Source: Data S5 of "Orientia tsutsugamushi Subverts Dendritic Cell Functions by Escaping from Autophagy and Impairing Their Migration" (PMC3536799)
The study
The authors infect mouse bone-marrow-derived dendritic cells (from Rag2 knock-out mice) with O. tsutsugamushi, the obligate intracellular bacterium that causes scrub typhus, and test activation, autophagy and migration.

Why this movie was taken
It is one of five films of a chemotaxis assay, one per treatment (unstimulated, LPS, live bacteria, UV-inactivated bacteria, live bacteria plus LPS). Here the cells received live O. tsutsugamushi and then LPS, a strong dendritic cell activator; the exact delay before LPS is not given for this movie. Cells were cast in a 3D collagen gel (1.5 mg/ml) in a channel slide, and the chemokine CCL19 in collagen was cast on the opposite side. Single grey panel, apparently transmitted light, no fluorescent marker; taken on a confocal microscope, one frame every 2 min for 4 h. No clock, scale bar or label for the gradient direction is visible.

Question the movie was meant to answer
How do dendritic cells given both live bacteria and LPS behave in a collagen gel with a CCL19 gradient?

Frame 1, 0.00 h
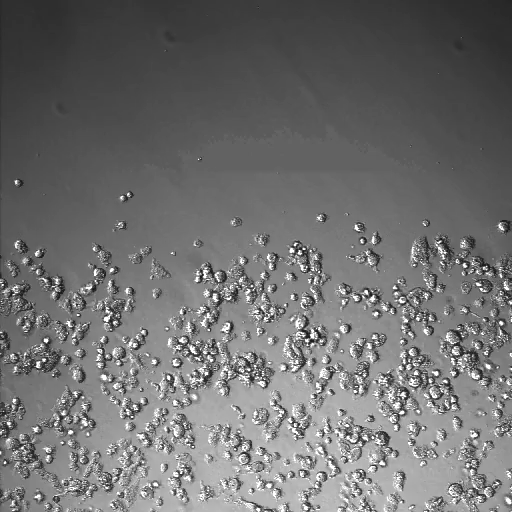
Dendritic cells from mouse bone marrow sit in a collagen mesh that stands in for tissue, and the test is whether they can leave it for a source of CCL19. Normally, LPS acts through TLR4 to mature these cells: they raise surface MHC II and costimulatory molecules and switch on CCR7, the receptor that reads CCL19 and guides them to lymph nodes. In other 3D gels, mature cells crawl in an amoeboid way, pushing an actin-rich front between fibres and squeezing the nucleus through with myosin, with little need for integrins. Here they also received live Orientia, which replicates free in the cytosol and could disturb this programme; the bacteria cannot be seen in this unlabelled view.

At the start the cells are crowded on one side, many in clumps, with only a few single cells ahead of the edge and almost empty gel beyond. The empty side probably faces CCL19, though nothing marks it. Many cells have rough, ruffled or spiky margins and a few are elongated or triangular, consistent with activated dendritic cells that are already spreading. Others are compact and round, and could be resting, not yet polarized, or dying. A single frame cannot show who moves.

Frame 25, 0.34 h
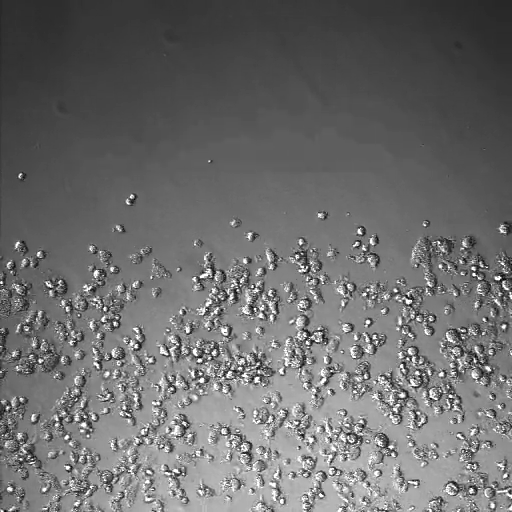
Many dendritic cells are actively motile, but over these 20 minutes they are not advancing as a population. Within the crowd, cells change outline and neighbours and clumps loosen and re-form, while the leading edge stays almost where it was and the gel beyond remains nearly empty. The actin machinery therefore works in many cells; what is missing so far is persistent, shared direction.

Behaviour is mixed at the edge. One spiky cell pulls in and rounds up, and two large ruffled cells spread toward each other until they touch. The triangular cell and several round ones hardly move, and the farthest single cell shifts by about one diameter, little more than nearby debris drifts.

In other collagen assays, mature dendritic cells following CCL19 commonly cover several cell lengths in this time. The gradient may not have reached these cells yet, CCR7 signalling may be weak, or cell contacts may hold them back. Infection could contribute, but this movie alone cannot show that.

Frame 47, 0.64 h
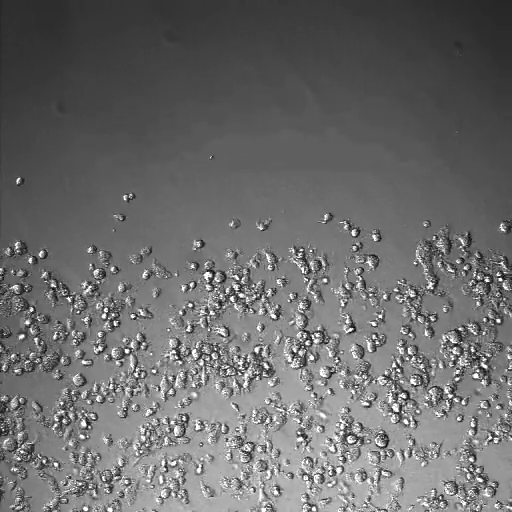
Dendritic cells keep crawling and remodelling their margins, and a few at the front now step toward the empty gel, but the population still does not advance. One front cell moves forward by about a diameter. Another shifts obliquely forward and puts out arms, and large ruffled cells near one end of the edge push their fronts slightly outward. The farthest single cell drifts slightly back instead, while the triangular cell and several round ones stay put, so this is weak evidence for guidance.

Inside the crowd, cells lengthen, round up and change neighbours, yet the main clusters persist. Adhesion between cells probably competes with crawling there; in other dendritic cell cultures, LFA-1 and ICAM-1 support such clustering.

A late gradient remains plausible: a small chemokine can need an hour or more to diffuse a millimetre, though the distance here is unknown. If CCL19 is already present, these cells are moving without reading it well.

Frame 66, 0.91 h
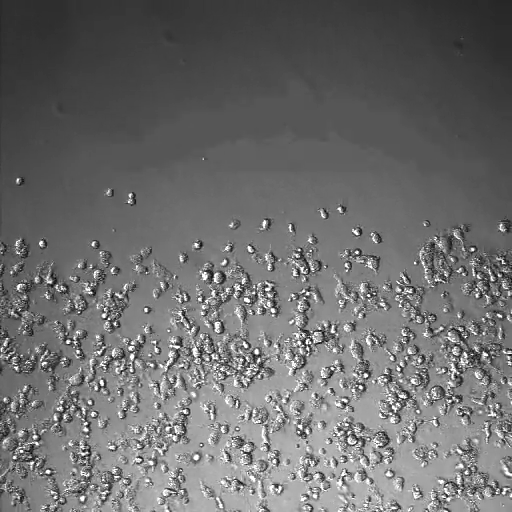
Dendritic cells at the front now take clearer steps into the empty gel, but only a handful of them, so this is scattered escape rather than a collective response to CCL19. One cell behind a leading pair crawls up, touches it briefly, then moves on past it and forward while the pair stays together; contact can therefore be short and need not stop a crawling cell. Another front cell advances by one to two diameters and then stalls. A few compact single cells now lie just ahead of a cluster, probably released from it. The farthest cell, the triangular cell and a pair of round cells stay put.

Behind the front, a compact central cluster opens, while cells extend long processes between neighbouring clumps and some point away from the empty side. Actomyosin is active, but polarity is not shared. The few forward steps could reflect early CCR7 guidance, or random crawling from a crowded edge into free space; this interval cannot separate them.

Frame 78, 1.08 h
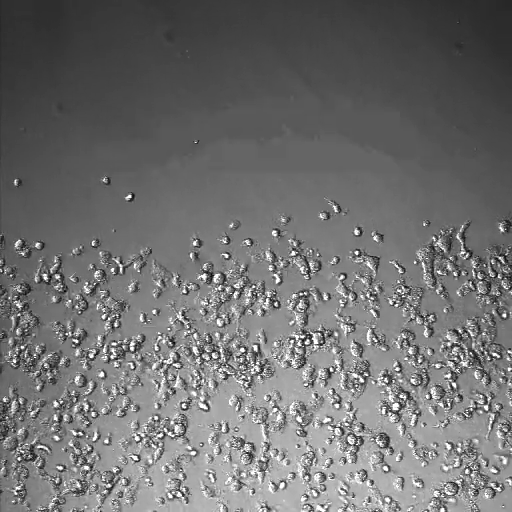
Individual dendritic cells at the front polarize more clearly, but their directions still disagree and the edge as a whole has hardly moved. Two leading neighbours make contact; then one turns, stretches and sends a branched process into the empty gel while the other rounds up in place. Near one end of the edge, a ruffled cell pulls itself into a narrow, forward-pointing shape. Actin probably drives these protrusions, but so far there is little net travel. One isolated cell moves about a diameter and a half forward and another front cell about one diameter, yet a nearby cell backs toward the crowd.

Behind them, cells branch, elongate and swap neighbours within minutes, while the triangular cell and a round pair stay anchored or inactive.

The crawling machinery is thus working; weak or late CCL19 sensing remains possible. A tiny particle also shifts forward, so small steps alone are poor evidence for guidance.

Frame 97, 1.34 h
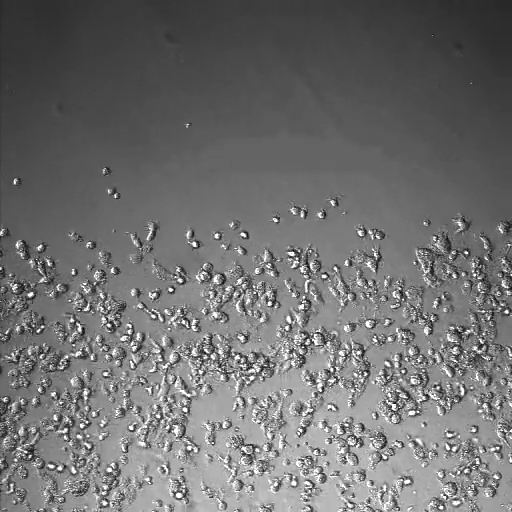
Several front dendritic cells now step toward the empty gel in the same interval, the best hint of shared direction so far, though most of the edge still holds. A slender pair left of centre replaces an earlier branched group there and reaches about two diameters farther forward. Near the middle, a few cells close up behind the branched leader, which keeps its processes but barely travels. The narrow cell at the far right loses its stretched shape and respreads farther forward with a spiky front, consistent with repeated protrusion and contraction.

Far ahead, the touching pair that has led since the start overlaps and then shows as two bodies again, shifting mainly sideways with little forward gain, so its members can move without parting. The single cell beyond it gains about one diameter. Another outlying round cell and a round pair stay fixed, so the whole gel is not drifting, although a loose particle also moves forward.

Behind the front, clumps stretch and regroup, and one process extends backward from the central cluster. CCR7 guidance may be starting in a minority, but crowding could also spread cells into open gel.

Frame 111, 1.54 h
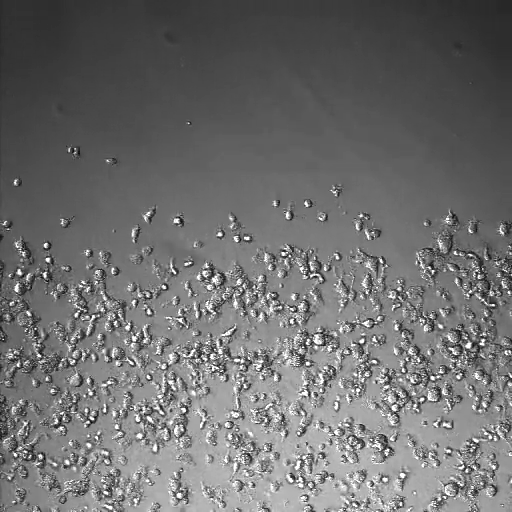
Guided migration now looks more likely, but only in a minority of dendritic cells. Far ahead of the crowd, the touching pair crawls obliquely forward together about six diameters, most of it in the first 8 minutes and then more slowly. At 10–15 µm per cell that early run is roughly 7–11 µm/min, a true sprint, and contact does not prevent it. The outlying round cell stays put, so gel drift cannot explain this. The two cells keep pace closely, so they probably adhere to each other or one follows the other's path through the collagen.

Along the edge, several cells step forward by one to two diameters, often with a ruffled or spiky front, including the slender pair's leading member and a cell beside the spiky leader near the middle. Round neighbours among them do not move.

Within the crowd, clumps loosen into smaller groups. One elongated cell pulls free on the forward side of the central cluster, while the backward process lengthens. Weaker cohesion probably lets cells leave, but shared polarity is still missing. Rising CCL19 sensed through CCR7 could favour the front cells; random dispersal remains possible.

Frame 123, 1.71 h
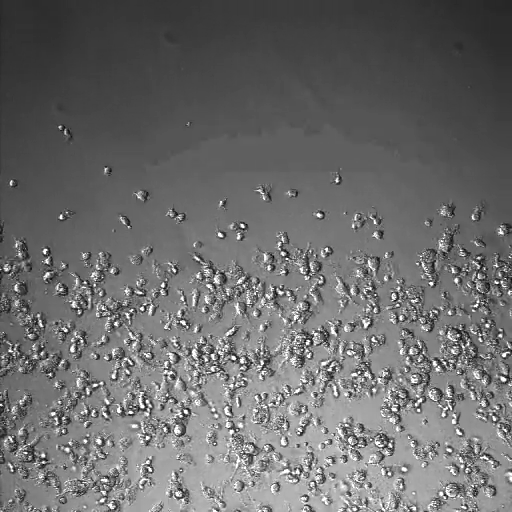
A loose vanguard of dendritic cells is now moving in broadly the same direction, the strongest sign so far of guidance, while the crowd behind still does not follow. Several front cells, including the leading member of the slender pair and a spiky neighbour group near the middle, advance about one to two diameters. Many share the same oblique heading, whereas an inactive round outlier and the loose particle ahead barely shift, so gel drift is a poor explanation. CCL19 acting through CCR7 would fit, probably by stabilizing actin at one side of each cell.

Guidance is not uniform. The farthest pair advances early, then slows and turns end to end, still together; a lone cell near it slips back slightly. Two front neighbours merge into one branched group yet keep advancing, so contact does not always arrest crawling.

Inside the crowd, cells branch, retract and regroup with little net progress. Adhesion, immaturity or infection could restrain them; spread into open gel could still explain part of the front's bias.

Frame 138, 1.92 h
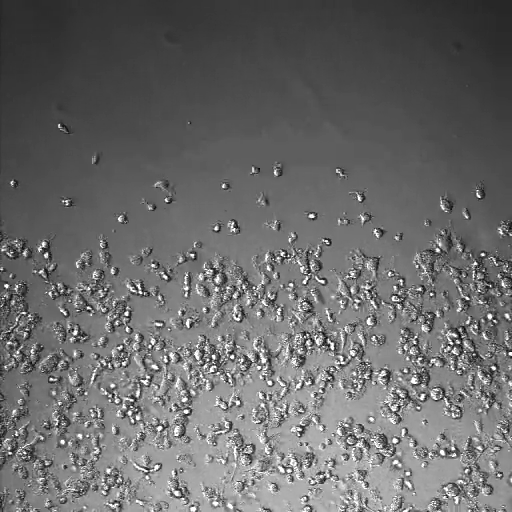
The dendritic cell vanguard keeps moving in the same forward direction, and its cells are also separating from one another, so the bias now persists across successive intervals. The branched leader splits into two compact cells that both end two to three diameters farther on, showing that the earlier contact was reversible and did not stop crawling. A pair to its left also separates: one cell goes obliquely forward, while the other closes behind a cell that has spread a broad front, probably an actin-rich lamella. The lone cell that slipped back now advances. The farthest pair slows almost to a stop, and the round outlier and loose particle hold still.

If these cells are 10–15 µm wide, the best cover about three diameters in 12 minutes, roughly 2–4 µm/min. That is no slower than LPS-activated bone-marrow dendritic cells in a steep CCL19 gradient in one microfluidic study, about 94 µm in an hour (PMC9395945). Speed therefore does not argue against CCR7 guidance here; patchy participation does more, since the crowd behind still lengthens, branches and regroups without following. Since front cells have the most open gel, dispersal from crowding remains a rival explanation.

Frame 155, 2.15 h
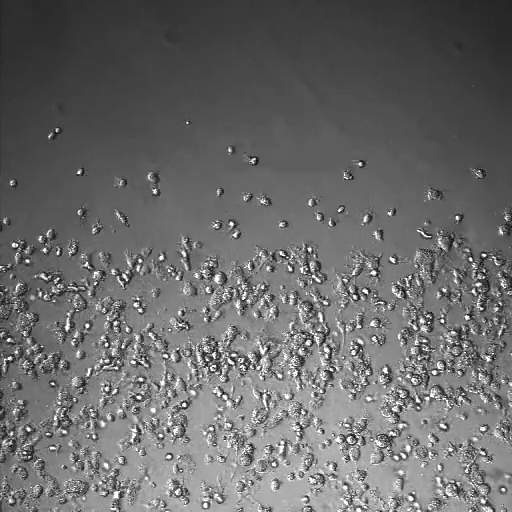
The dendritic cell vanguard keeps feeding into open gel, but headings now fan out, which weakens the shared oblique course I described earlier. Near the middle, one cell waits, covers about three diameters forward and sideways, then stops; its neighbour follows mostly sideways. Farther along, two cells converge: one crawls mainly sideways by more than two diameters, while the other comes up obliquely forward beside it. A cell to the left covers about four diameters forward and outward. Such bursts and pauses fit repeated actin-driven protrusion and probably brief CCR7 signalling, rather than steady steering.

The broad-fronted cell stretches forward, then rounds up with little net gain. On the left flank, cells even lose ground: the leading pair slips slightly back and sideways, a lone cell near it retreats about two diameters, and another backs toward the crowd, while the round outlier stays fixed. Across the whole front, though, cells gaining ground still outnumber those losing it by about three to one. The bias is therefore weak and uneven; a shallow gradient, local collagen or random dispersal could all produce this.

More single cells lie just ahead of the crowd, whose forward clumps loosen, while the rear still reshuffles without advancing.

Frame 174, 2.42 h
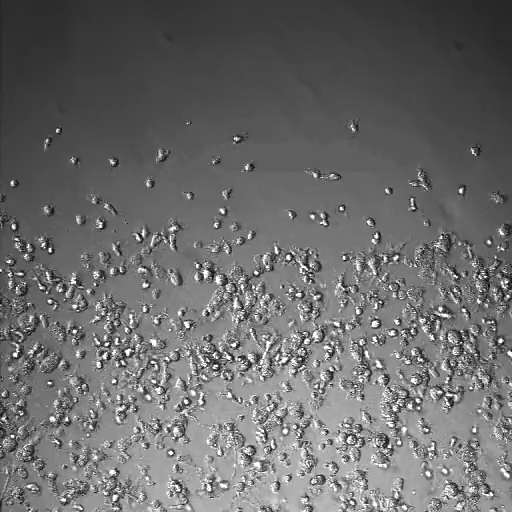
Guidance regains weight this interval, because dendritic cells already in sparse gel, where crowding can no longer push them, resume forward crawling. One right of centre covers three to four diameters, pausing briefly midway, while one near the far end of the front advances steadily by two. Left of centre, one member of a touching pair breaks away about two diameters forward and a nearby cell makes a similar step. If cells are 10–15 µm wide, the fastest reaches roughly 2–3 µm/min, so the stalls I stressed last time were at least partly pauses. CCL19 sensed through CCR7 would fit, but chance persistence remains possible.

Responses still differ: one leading cell slips back as its neighbour passes it, two others link side by side, and the farthest pair separates as one member stretches rearward. The round outlier and loose particle hold still.

In the crowd, the central cluster fans out and a few elongated cells extend the left edge slightly, but most cells keep reshuffling. Adhesion, incomplete maturation or infection could hold them back.

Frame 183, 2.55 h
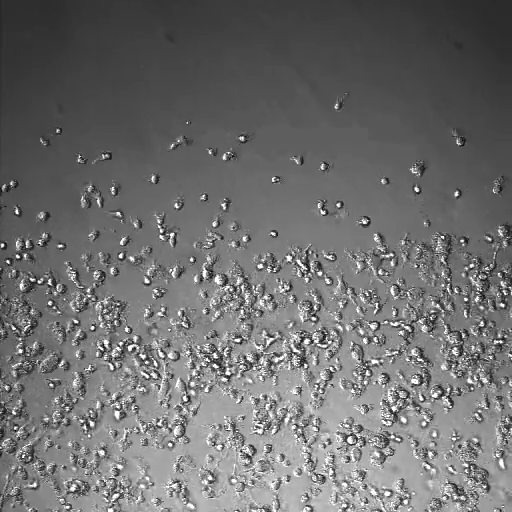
The vanguard's forward bias strengthens, and one dendritic cell sprints well ahead of its neighbours' usual pace. A cell just ahead of the crowd's middle covers about four diameters in 8 minutes, first obliquely and fast, then straight forward and more slowly. At 10–15 µm per cell that is 5–7 µm/min, comparable to the leading pair's earlier run.

The farthest cell advances about two diameters, partly by a sideways step midway, then extends a thin forward process. The linked pair behind it separates while both members move forward, and a cell near the far end steps obliquely the same way. These sparse cells have little crowding to push them, so CCL19 read through CCR7 is the better explanation, with actomyosin probably driving the bursts of movement.

Steering remains loose: another leader barely moves, and the round outlier and particle stay fixed. On the left, individual cells peel off the edge, but compact clumps behind them persist, probably held by adhesion.

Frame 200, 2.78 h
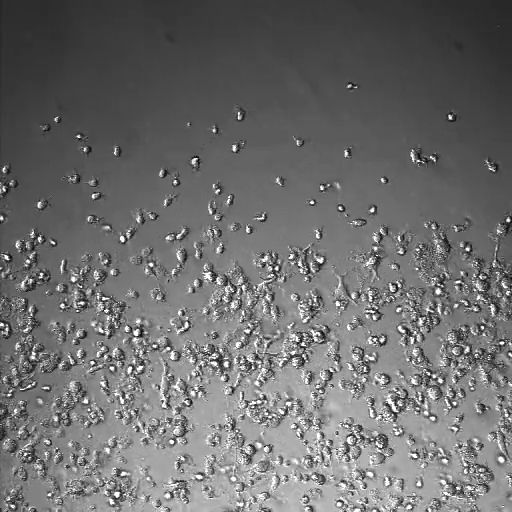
The vanguard dendritic cells now advance in their most coherent way so far: across the full width of the front, most sparse cells gain one to two diameters toward the empty gel in 14 minutes. At 10–15 µm per cell that is only about 1–2 µm/min, so the burst I estimated last time is not typical. The farthest cell crawls forward steadily, then swings sideways; another stalls before stepping ahead. The round outlier and loose particle hold still. Roughly seven in ten front cells move forward and very few retreat, whereas random dispersal of spaced-out cells should give many more backward moves, so CCR7 guidance by CCL19 gains weight.

A rough leader is apparently joined by a trailing cell, making a small touching group.

The crowd responds differently. Near its edge, two cells stretch long branched processes yet stay put, a star-shaped cell deeper in does the same, and the central cluster persists. They still extend processes, so adhesion may hold them. In other work, CCR7 internalises CCL19, so front cells might also deplete it for those behind; that is a guess here.

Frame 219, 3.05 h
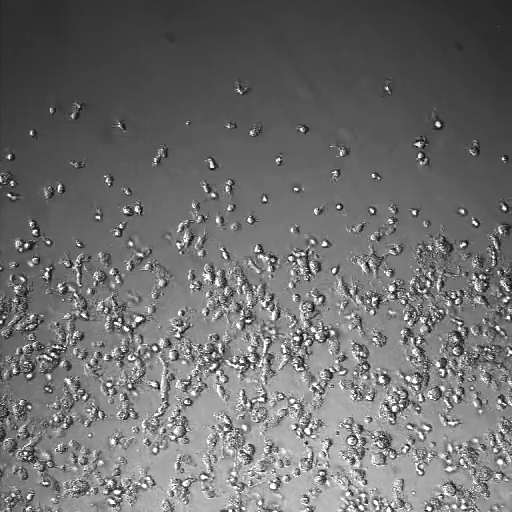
Forward guidance persists in the vanguard dendritic cells, while some cells remain completely inactive among them. One leader left of centre crawls steadily forward about three diameters, drawing level with the farthest cell; at 10–15 µm per cell that is roughly 2–3 µm/min. Two neighbours on the left flank gain about three as well. The farthest cell instead slips back, travels sideways, then returns to its earlier level: motile, but loosely steered. The trailing-and-leading group compacts, then lines up along the forward axis.

The round outlier holds its place while other cells crawl up beside it, so it still shows that the gel around it is not drifting; it could be quiescent, dying or firmly attached. On the right flank a different leader moves sideways and slightly back while extending a thin forward process, which shows that protrusion and travel can disagree.

In the crowd, more cells look elongated along the forward axis, and a star-shaped cell narrows that way, yet they barely travel. Shared polarity may be emerging, perhaps as CCL19 reaches them, but alignment along collagen fibres or traction from neighbours could do the same. Adhesive clusters persist.

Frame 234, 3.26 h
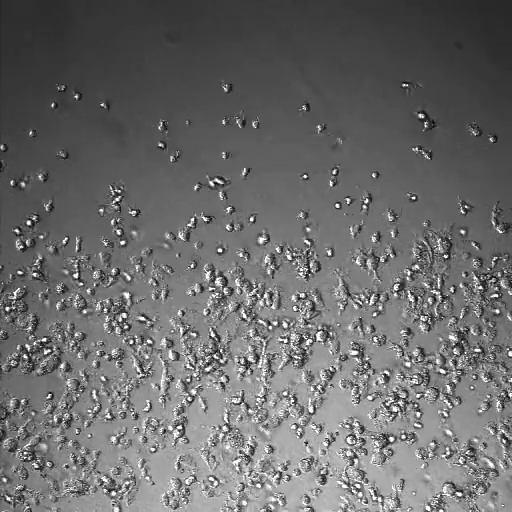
The vanguard dendritic cells keep crawling toward the open gel, but mainly by closing up on the leaders. On both flanks and right of centre, sparse cells gain about two diameters in 13 minutes, mostly steadily, while round cells among them and the loose particle hold still. At 10–15 µm per cell that is about 1.5–2.5 µm/min, consistent with modest CCR7 guidance.

The two farthest cells gain almost nothing: one slips sideways, while the other steps forward, swings sideways and drifts back. They are motile but poorly steered there; chance, local collagen or a shallow gradient could explain it.

Front cells also couple briefly. On the right, neighbours join into a column along the forward axis, then part into two groups; a left-flank leader resolves into two cells that both advance.

In the crowd, a star-shaped cell broadens, then stretches out long processes again without travelling. Its cytoskeleton is clearly active, so poor traction, adhesion or weak sensing probably limits it more than lack of protrusion.

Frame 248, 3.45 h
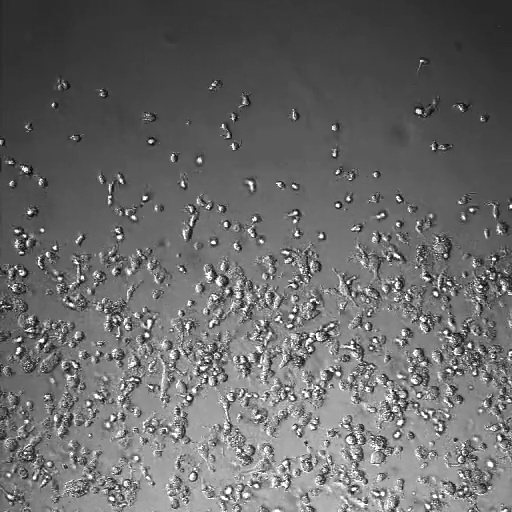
The farthest dendritic cell resumes forward crawling, so the poor steering I saw there last time was at least partly a pause. It moves sideways and forward about three diameters in 11 minutes, fastest in the last few, and ends with a thin process trailing behind it. That shape fits an actin-rich front pulling away from a rear that actomyosin has yet to retract. At 10–15 µm per cell, its average is roughly 3–4 µm/min, with little crowding to push it, supporting CCR7 guidance.

Cells on the right flank gain about two diameters, and one leader leaves a brief central grouping in the same direction. Another central leader slips back, and the second-farthest cell mostly drifts sideways, while a round left cell and the loose particle hold still, so guidance remains uneven.

In the crowd, a dense left clump loosens. At the right edge, elongated and compact cells come away from a broad ruffled group, but its large granular core stays where it was, suggesting that adhesion weakens for some members only. The two star-shaped cells stay anchored, so loosening does not yet mean wholesale advance.

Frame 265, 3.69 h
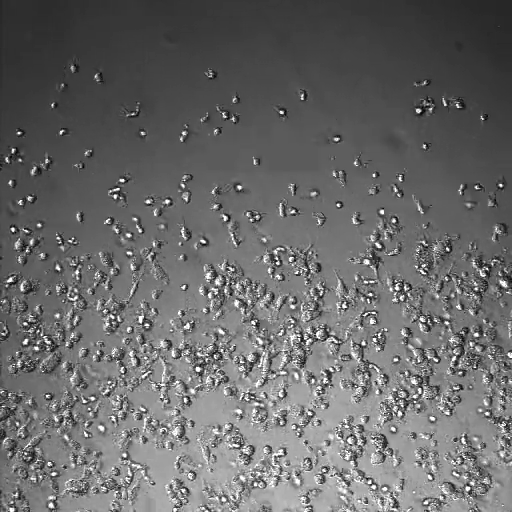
The dendritic cell vanguard still moves forward in bursts, but its farthest cell reverses, so steering remains loose. That cell holds briefly, backs up about two diameters and turns crosswise. The thin rear process I read as a trailing tail was therefore either a tether that pulled it back or a new front; its shape was poor evidence for guidance.

A cell right of centre does the opposite: after a few minutes with only small shifts, it covers nearly four diameters obliquely forward in about eight minutes, then slows again. At 10–15 µm per cell that is roughly 5–7 µm/min. In sparse gel, such a run fits actomyosin-driven crawling, probably with intermittent CCR7 input. On the left flank, a rough leader resolves into two cells, one moving ahead, and its neighbour gains one to two diameters. A nearby round cell and the loose particle stay fixed.

At the crowd's edge, one star-shaped cell narrows into a forward-pointing spindle and the other gains round neighbours, yet neither travels. Polarity alone is not freeing them; adhesion or poor traction remains likely.

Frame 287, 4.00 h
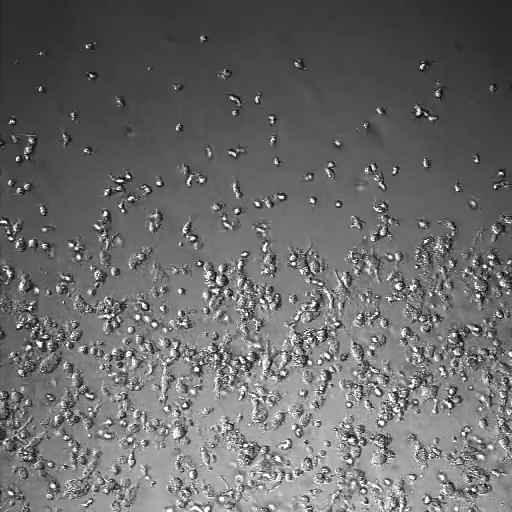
The vanguard dendritic cells end the film with a broad forward push, still in bursts: on both flanks and near the middle, leaders gain about two to four diameters in 18 minutes. Near the middle, one leader stays almost still and is joined from behind by a second cell; in the last four minutes one of the two breaks away nearly four diameters forward. Its roughly 9–14 µm/min, at 10–15 µm per cell, is a brief sprint. A leader to its right also makes most of its gain then, while a left-flank leader advances more gradually. On the right flank, the crosswise cell that had reversed is joined by a neighbour and recovers about two diameters, so its retreat was temporary. With the loose particle almost fixed, repeated gains in sparse gel favour CCR7 guidance by CCL19, probably driven by actomyosin.

The crowd remains divided. A long spindle on its left persists for over ten minutes, then is lost without clear advance; parallel spindles form near the middle, yet compact clusters hold.

Exposure to Orientia and LPS therefore does not abolish migration here, but most cells stay behind. Infection, incomplete maturation, adhesion or limited CCL19 could explain that; only the other treatments can separate them.

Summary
Dendritic cells leave tissue by crawling: actin pushes the front, myosin squeezes the cell through collagen, and CCR7, normally raised by LPS, biases direction toward CCL19. For about the first 1.3 h, cells in the crowd changed shape and swapped neighbours, but the population hardly advanced (0.00 and 1.08 h), and isolated cells at the front rarely travelled. Between 1.3 and 1.9 h, a loose vanguard began stepping into empty gel, led by a touching pair that sprinted ahead. By 2.15 h dozens of single cells lay ahead of the crowd, although several paused, moved sideways or retreated. From about 2.4 h the forward bias returned and persisted, in bursts and pauses of typically 1–3 µm/min with brief sprints several times faster, if cells are 10–15 µm wide. By 4.00 h roughly 90 cells lay beyond the original edge, against about 14 at the start, while most of the crowd stayed behind, reshuffling and stretching.

Several round cells held position for hours, so bulk gel drift cannot explain the advance.

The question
The movie answers partly. Dendritic cells given live Orientia and then LPS can migrate: after a delay, a minority crosses into the presumed CCL19 side, intermittently and with loose steering, while most remain. The frames at 0.00 and 1.08 h show the lag, 2.15 h the first substantial escape, and 3.05 and 4.00 h the continued advance beside a persistent crowd.

Guidance is more likely than simple spreading. Between 2 and 4 h, cells with no neighbour within about two diameters moved forward about six times as often as backward, which crowding or random dispersal alone should not give. Persistence of cells already heading outward could add to this bias.

The companion films help. With LPS alone, cells leave within about 20–40 minutes and reach far into the gel; with live Orientia alone the edge does not advance; unstimulated cells and those given UV-inactivated bacteria advance little. So LPS goes with migration even after Orientia, but here it starts later than with LPS alone. This is one film per treatment, with different starting densities and no gradient marker, so it suggests rather than proves that infection delays the response. Infection of individual cells and true scale are not shown.

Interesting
First, many vanguard cells look compact, whereas large granular, ruffled or star-shaped cells near the edge protrude for hours without leaving. They could be a less mature, more adhesive or macrophage-like subset, or heavily infected cells. I am confident of the contrast, not its cause. Live labels for CCR7, MHC II, macrophage markers and bacteria, combined with tracking, would test it.

Second, travel itself switches on late. Isolated front cells moved more than half a diameter in only about 15% of 6-minute windows in the first hour, but in about 70% in the third, as if both motility and direction were turned on together. Slow CCL19 arrival fits: in a similar collagen chamber a CCL19 gradient took two to three hours to become stable (PMC9234131). The early start in the LPS film argues that the gradient alone may not explain it, so late CCR7 induction or clusters that loosen slowly are also possible. The lag is clear; its cause is unknown. Imaging labelled CCL19, pre-equilibrating the gradient, and omitting or reversing CCL19 would separate these.

Third, some cells in the crowd form long spindles along the forward axis yet barely travel, notably at 3.05 and 4.00 h. They could sense direction but be anchored, or simply follow aligned collagen. I am moderately sure of the alignment. Collagen reflection imaging, traction measurements and integrin blockade would help.

